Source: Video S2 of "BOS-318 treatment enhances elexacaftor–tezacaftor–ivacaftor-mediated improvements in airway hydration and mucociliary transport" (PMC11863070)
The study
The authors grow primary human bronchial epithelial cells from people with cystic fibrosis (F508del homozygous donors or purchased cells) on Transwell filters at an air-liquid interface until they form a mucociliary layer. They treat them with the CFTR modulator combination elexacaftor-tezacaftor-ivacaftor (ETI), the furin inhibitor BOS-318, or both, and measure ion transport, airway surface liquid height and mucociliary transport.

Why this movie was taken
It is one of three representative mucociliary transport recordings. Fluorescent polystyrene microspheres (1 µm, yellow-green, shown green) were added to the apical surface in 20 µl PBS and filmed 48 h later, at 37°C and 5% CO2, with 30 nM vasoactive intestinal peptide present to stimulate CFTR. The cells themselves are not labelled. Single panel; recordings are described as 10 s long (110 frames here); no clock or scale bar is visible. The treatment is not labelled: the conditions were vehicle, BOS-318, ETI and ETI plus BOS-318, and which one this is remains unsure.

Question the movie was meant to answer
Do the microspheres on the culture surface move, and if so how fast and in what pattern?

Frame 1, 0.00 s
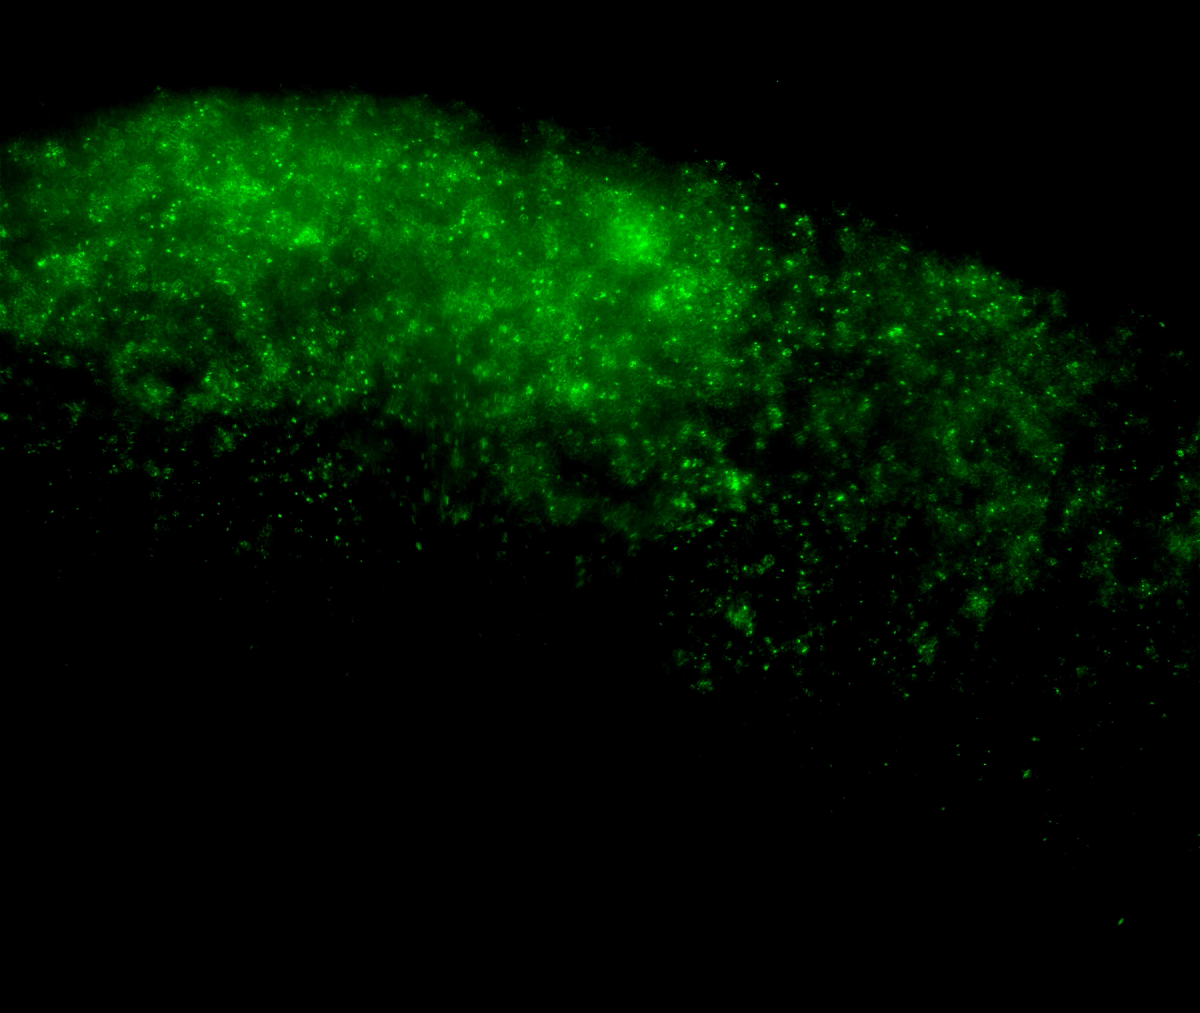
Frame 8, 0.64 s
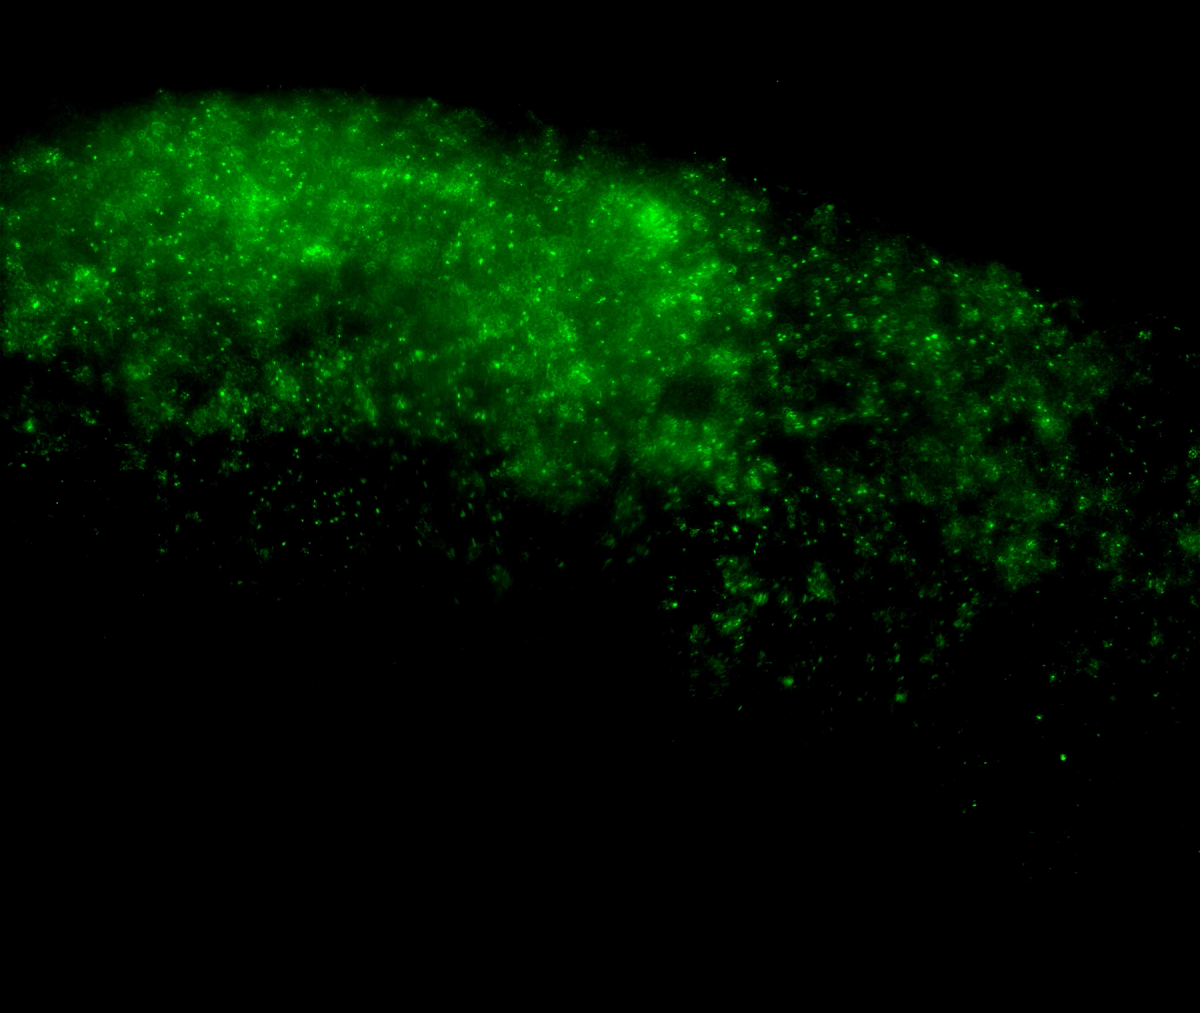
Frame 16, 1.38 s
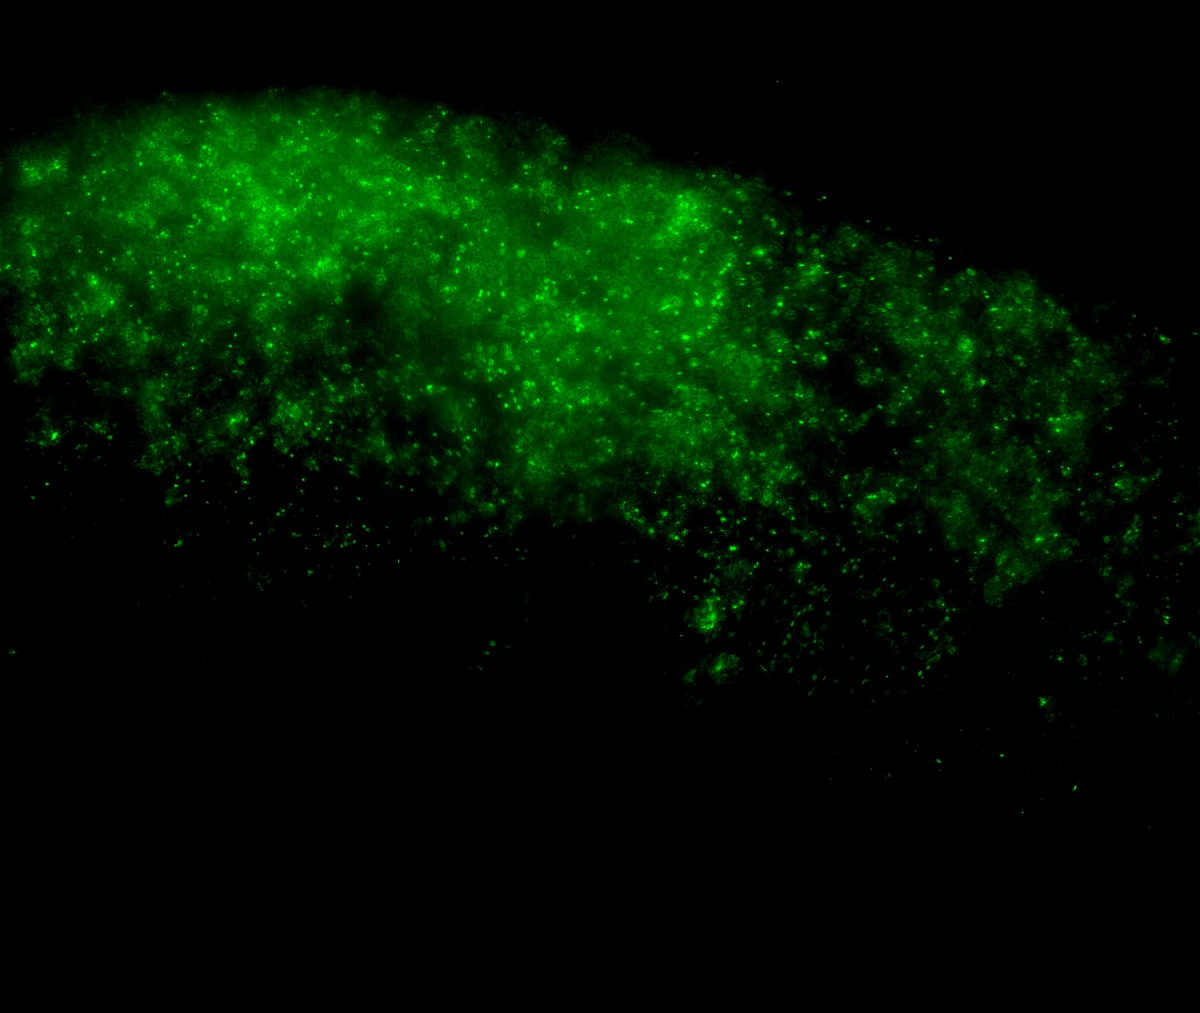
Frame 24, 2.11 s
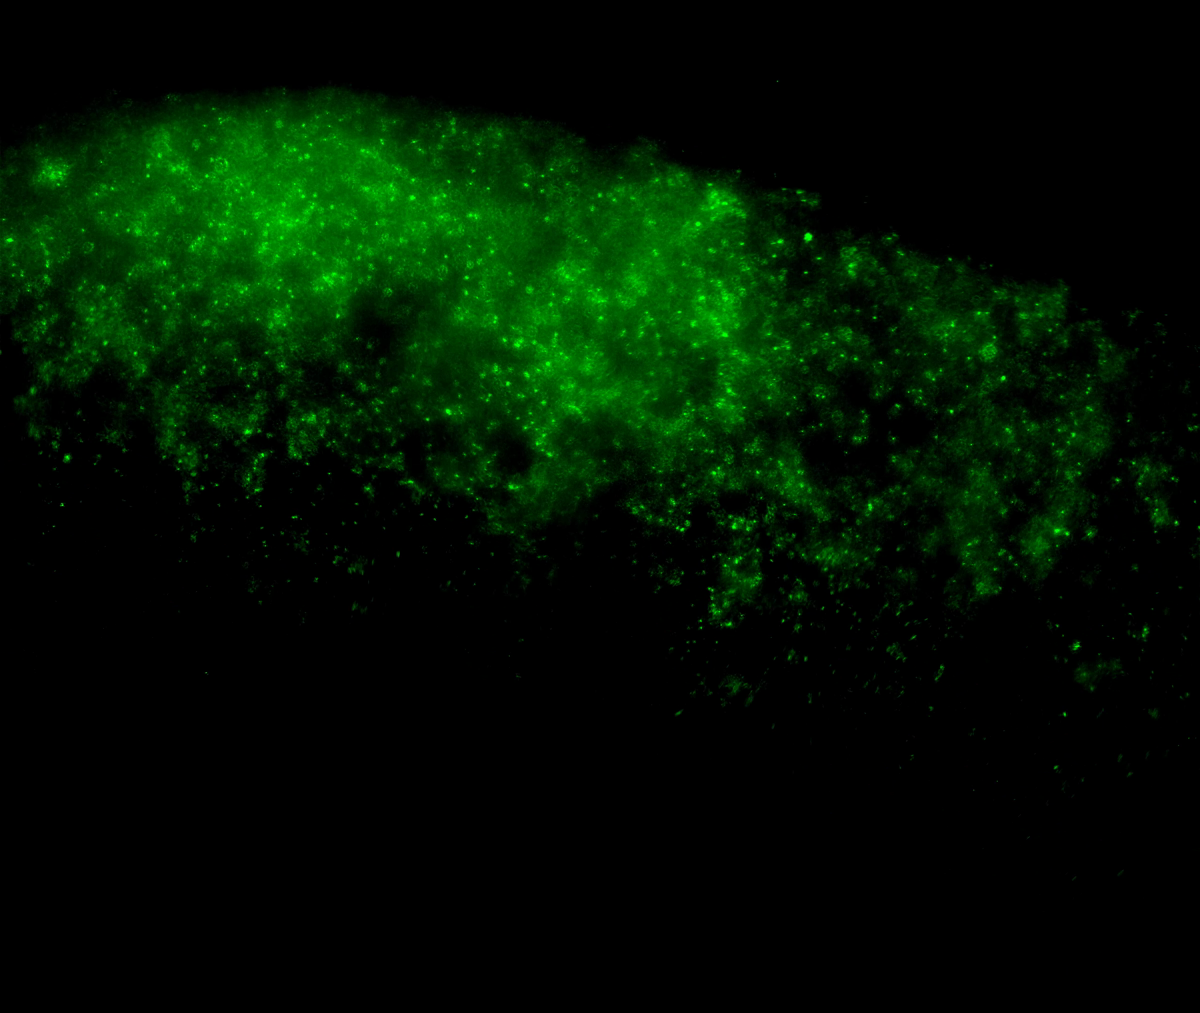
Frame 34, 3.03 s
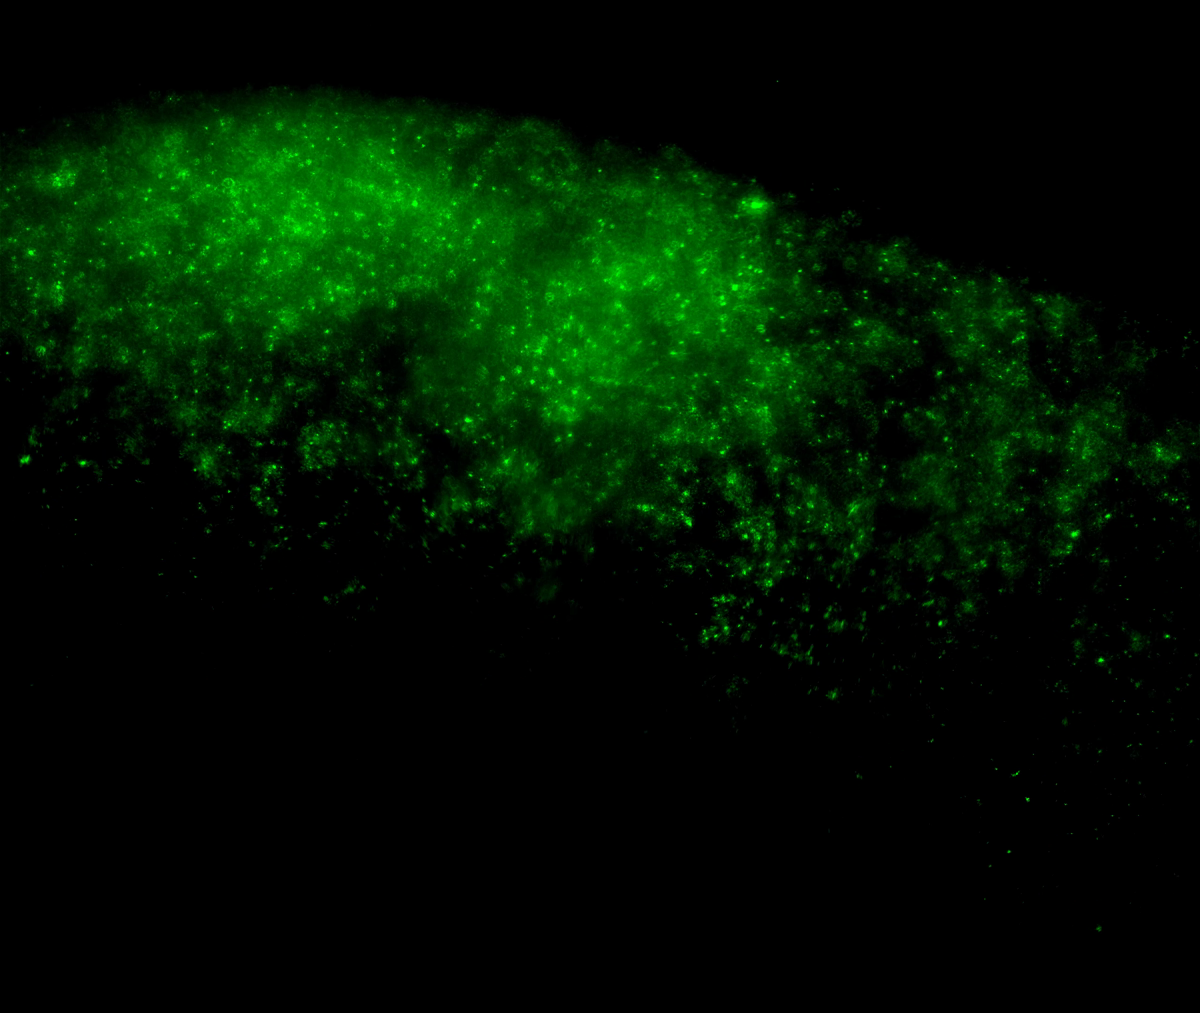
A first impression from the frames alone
Local flow reverses, accelerates and then nearly stops within ten seconds at one site. Seen: beads here descend at first, some as near-vertical streaks at 0.00-0.28 s. They rise by 3.94 s, streak upward at about their fastest at 7.7-8.35 s, lose about a third of their speed by 8.99 s and almost stop at 9.91 s. Neighbouring streams keep moving. Established: at this scale inertia is negligible, so flow over a fixed field of cilia should be steady unless the cilia, the mucus load or the coupling changes, and ciliary orientation is not expected to turn in seconds. Inference: the mucus above may be transmitting force intermittently, for example by storing and releasing elastic strain, by stick and slip against cilia, or as gel patches of different stiffness pass. The sequence of down, up and stop could be part of a slow oscillation, but less than one cycle is filmed. Mucus at another depth moving through focus is the main alternative.

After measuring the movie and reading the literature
Airway surface flow reverses within ten seconds
At one spot on one drug-treated cystic fibrosis airway culture, beads flowed one way, turned round, surged the other way and almost stopped within ten seconds while the swirls beside them changed; the cause was not tested.

The cause of this reversal is untested: cilia are not visible, there is no depth stack, no cilia-arrested control and only ten seconds of film. What follows rests on one site in one movie.

Mucus on a ciliated sheet is expected to flow steadily over seconds, because inertia is negligible and cilia turn by at most 35-40 degrees in a day. In this ETI-treated culture (identified in the supplement) one site does not. At the inner margin of the bead band, beads move down at about 7 px/frame, turn at about 3 s, push up briefly at 3.7 s, pause, surge to about 8 px/frame near 7.6 s and nearly stop by 9.9 s. The reader's sequence is right, although two thirds, not one third, of the speed is gone by 8.99 s.

Three of three site windows, a bead vote without flow prior, and tracked beads agree; shuffled frames give no signal. Sharp and blurred beads reverse together and 110 tracks turn round, which speaks against layers alternating in focus, though few sharp beads were measured at the fastest moments. The neighbour on the left moves oppositely during the surge (r=-0.88) and field-median subtraction changes little, so stage motion is not the main cause. A weak field-wide change near 3.5-4.5 s may add to the small first push.

The surrounding swirls change too. A counter-clockwise swirl lies right of the site at 0.4 s and left of it at 7.8 s. It is tempting to say one swirl moved. Against that, opposite curl flanks the jet in both episodes, the leading flow pattern simply changes sign, and the flow between is too weak to follow. Against pure inversion, the left neighbour flows down in both episodes. Shift and in-place reversal remain unseparated.

Elastic recoil or stick-slip is weakened, not excluded: the surge rises and falls symmetrically and six of six advected parcels drift rightward rather than home. Cilia acting on a patchy moving gel is my preferred driver, about 45%. Surface-tension flow, draught or a settling disturbance in a liquid-rich rim is a serious rival, since ETI cultures have thick menisci.

It repeats in 0 of 2 other movies: vehicle beads are motionless, and ETI plus BOS-318 streams steadily with 0 of 46 windows reversing, against 18% of 39 here. One movie per condition cannot show a treatment effect.

The source paper plots mean speeds only. The nearest paper describes abrupt recoil in CF pigs; culture swirls are described as stable. What is left as new is one gradual local reversal, hidden by a ten-second mean.

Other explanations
(1) Elastic recoil or stick-slip (the reader's idea): about 22%, not excluded. For: vertical path partly reverses, leading mode changes sign. Against: slow symmetric surge; 6 of 6 advected parcels drift right (54-160 px from start to end, computed from the flow field), not back to their start; left neighbour does not invert. 
(2) Air draught, evaporation, surface-tension flow or settling disturbance in a liquid-rich rim: about 25%. For: thick ETI meniscus in Fig S1, and the bead arc may be that ring (inference). Against: S3 is steady. 
(3) Two layers alternately in focus: under 5%. Sharp and blurred beads agree and individual beads turn. Against this rejection: no z-stack, few sharp beads at the fastest moments, sharpness index falls at 7-8 s (0.31 to 0.19), and a minority of beads moves down at -2.5 px/frame at 8-9.5 s, perhaps at the tongue edge. 
(4) Stage or whole-medium motion: about 2% as main cause; neighbours move oppositely. A field-wide change in median vx (0.4-1.9 px/frame, dip at 3.5 s, peak 4.5 s) coincides with the small 3.7 s push and may contribute to it. 
(5) Cilia turning or stopping within seconds: about 5%; beating not visible; known turning at most 35-40 degrees in 24 h. 
(6) Periodic oscillation: untestable, two pushes only.

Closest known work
Nearest: PMC9060506 (opened, passages): microdisks in CF pig airways move forward then abruptly recoil to near their start, attributed to elastic mucus strands. Same: reversal in CF airways. Different: abrupt, in vivo, centimetre scale. Left as new: a gradual, local reversal with changing swirls in a human culture on ETI, at one site in one movie. 
PMC5799192 (opened, passages): mucus swirls in human bronchial cultures, described as stable circular domains. 
PMC7242329 (opened, passages): cilia turn with flow, at most 35-40 degrees in 24 h. 
PMC4975472 (opened, passages): axisymmetric viscoelastic model; start-up transients and reversed secondary flow, then quasi-steady. 
PMC12779159 (opened, passages): Newtonian model; swirls, and reversed transport for some prescribed wave phases. 
PMC13345036 and PMC8620232 (opened, no match for reversal terms). The authors' earlier BOS-318 paper was not found or opened.

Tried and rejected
Rejected by test: alternating focus layers (sharpness thirds), stage motion (median subtraction, opposite neighbours), noise (shuffled and known-shift controls). Narrowed after rechecking: 'one swirl moved from right to left' is not established, since paired opposite curl and a sign-changing leading mode fit in-place reversal as well. Not established: a 4-s rhythm; treatment dependence. A last literature search was refused at the limit; searches covered titles and abstracts only.

